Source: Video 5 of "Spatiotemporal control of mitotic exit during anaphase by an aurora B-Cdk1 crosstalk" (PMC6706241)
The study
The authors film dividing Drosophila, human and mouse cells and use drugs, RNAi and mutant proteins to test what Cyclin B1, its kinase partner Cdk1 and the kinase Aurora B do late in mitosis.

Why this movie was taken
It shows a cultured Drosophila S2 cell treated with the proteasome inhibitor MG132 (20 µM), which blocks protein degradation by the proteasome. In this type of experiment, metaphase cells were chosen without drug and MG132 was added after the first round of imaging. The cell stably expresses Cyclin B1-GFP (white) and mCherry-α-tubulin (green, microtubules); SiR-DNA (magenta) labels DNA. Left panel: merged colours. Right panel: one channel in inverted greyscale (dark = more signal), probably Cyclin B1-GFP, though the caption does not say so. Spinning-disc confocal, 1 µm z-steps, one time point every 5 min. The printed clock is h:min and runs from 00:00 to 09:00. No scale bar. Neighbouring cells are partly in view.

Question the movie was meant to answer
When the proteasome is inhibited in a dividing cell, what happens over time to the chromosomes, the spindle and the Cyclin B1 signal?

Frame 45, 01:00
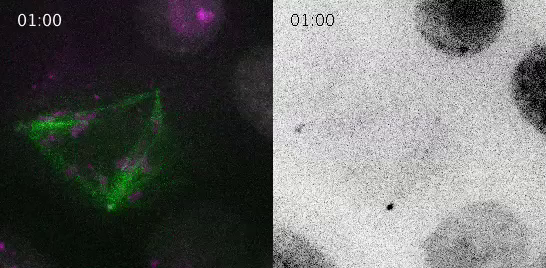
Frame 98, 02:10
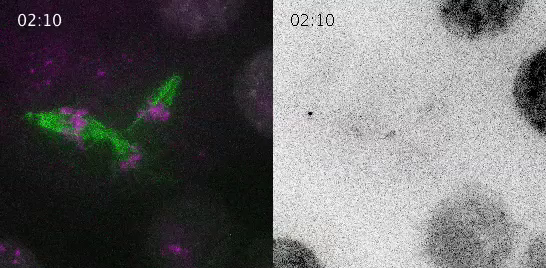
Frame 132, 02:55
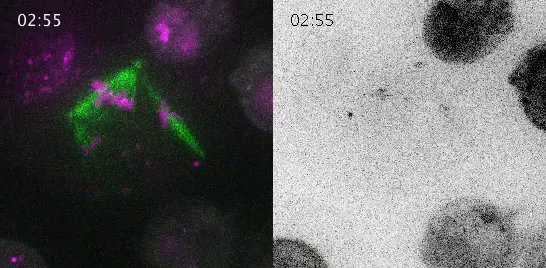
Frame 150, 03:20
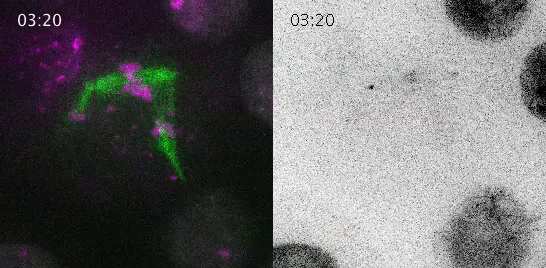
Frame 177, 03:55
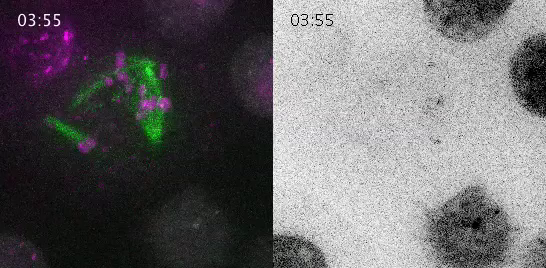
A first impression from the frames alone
A small Cyclin B1 remainder accompanies more than eight hours of mitosis-like arrest after anaphase. The frames show Cyclin B1 falling through chromosome separation and then levelling off near a sixth to a quarter of its start (estimate from my notes), while compact DNA and a spindle persist to 09:00 with no furrow. It is known that Cdk1 must be switched off for exit and that MG132 spares its activators. I infer that a small pool may keep Cdk1 above the exit threshold if the opposing phosphatases are also held down. Cyclin A, Cyclin B3 or other spared substrates could do this instead. Little recovery over hours suggests weak Cyclin B1 synthesis or slow residual destruction.

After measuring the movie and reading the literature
Leftover Cyclin B1 in a stalled dividing cell
In one fly cell given a blocker of protein destruction before its chromosomes parted, about a sixth to a third of the Cyclin B1 signal stayed while the cell remained in a division-like state for over eight hours, as the authors already reported and plotted.

Untested first. No movie or passage I read removes a cyclin during the MG132 arrest, measures Cdk1 in it, or adds a Cdk1 inhibitor late. That the Cyclin B1 remainder causes the long arrest is therefore inference.

What is seen. A cell leaving division normally destroys Cyclin B1 and so switches off Cdk1. In this one cell, given the proteasome blocker MG132 minutes before its chromosomes parted, spindle Cyclin B1-GFP fell to about 0.15-0.24 of its start at one to two hours, stood near 0.30-0.36 through the middle of the film and ended at 0.22-0.27, depending on background. Condensed chromosomes and a spindle remain at 09:00 with no furrow. From 04:20 to 08:00 the averaged signal peaks on the plate and poles, not on the tubulin. In the first hour after separation and in the last hour it does not favour the chromosomes, so haze or bleed-through cannot be excluded then. The middle rise may be compaction.

Repeats. A remainder is present in 3 of 3 MG132-treated S2 cells and in 0 of 1 untreated cell after telophase. Two facts cut against a simple reading. In Video 7, where Aurora B was also inhibited, the pool drifts down from 0.57 to 0.36 and much of it remains after the spindle has gone. In Video 9 the cell exits within about 10-20 minutes of Cdk1 inhibition while 0.38-0.43 of the signal stays, down from 0.54 by this measure. So remaining cyclin does not by itself hold the state; active Cdk1 seems to be needed, in 1 of 1 cell watched and in all those plotted in the paper. Stable Cyclin B3 can arrest S2 cells too, so Cyclin B1 need not be the only driver.

Source paper. It states that such cells stay arrested for hours with detectable Cyclin B1 and often revert to a metaphase-like state. Figure 3a is this cell; Figure 3e plots the centrosomal remainder in six cells, with the same dip and partial return. Figure 4e shows release by Cdk1 inhibitor, Figure 6f a remainder in human RPE1 cells. Slow drug uptake in S2 cells is given in Methods and accounts for the partial loss.

The nearest independent work opened, PMC3969274, used stable cyclin in mouse cells. What is left as new is slight: spindle values for one cell and a weak return of signal to regrouped chromosomes, cause untested. Phosphatases and synthesis were not measured. Verdict: real, correctly seen, already reported; low interest.

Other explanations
1) Cyclin A or B3, or another spared activator, is the main driver and Cyclin B1 a marker: about 25%. For: MG132 is not selective; non-degradable Cyclin B3 also arrests S2 cells in anaphase (figure opened). Against: none direct. 2) Arrest independent of Cdk1: about 5% for arrests of 30-60 min, given release by inhibitor; about 15% for hours 6-9, where nobody in the material read added the inhibitor. 3) Late GFP is all haze, autofluorescence or mCherry bleed: about 5% for 02:00-08:00 (plate and pole peaks); about 25% for 00:25-01:00 and 08:00-09:00, where the peak does not beat tubulin. An author response plot of total Cyclin B1-GFP (WT, SA, SD; condition not given in what I saw) also flattens near 0.2-0.25, so a floor in whole-cell values may come from background. 4) Rise after 2 h is compaction or focus (65%) versus new synthesis (35%): it comes as the parts regroup; the paper's six-cell centrosome mean also dips to about 0.35 and returns to about 0.5.

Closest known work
Nearest: PMC6706241, the source (opened: passages, figures): same cell, same remainder plotted over six cells, Cdk1 dependence tested. New beyond it: only the spindle-region numbers and the weak plate signal in one cell. PMC3969274 (opened by passages): mouse oocytes and zygotes with stable Cyclin B1 plus Cdk1-resistant separase revert to a prometaphase-like state; differs in species and in using a mutant cyclin. PMC3149067 (opened by passages): HeLa held in metaphase by MG132 or stable Cyclin B lose cohesion and scatter chromosomes; differs because anaphase had not begun. PMC7529458 (abstract only): Cyclin B proteolysis starts ordered exit. Potapova 2006 is cited by the source for mitotic reversal; not readable here. Skoufias 2007 is recalled only; not found.

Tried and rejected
Haze or tubulin bleed as the whole late signal (rejected for 02:00-08:00 only). Bleaching as cause of the early fall (neighbours steady or rising in the first hour). My first DNA map was the exact negative of the tubulin map and told nothing; redone in a check. Panel registration was weak (-4 px, r=0.37), so no fine kinetochore claim. My earlier statements that Video 9 GFP was unchanged on Cdk1 inhibition and that neighbours never dimmed are withdrawn. Tubulin-based masks in Video 7 after about 07:40 fail as the spindle is lost; whole-cell disc used instead.

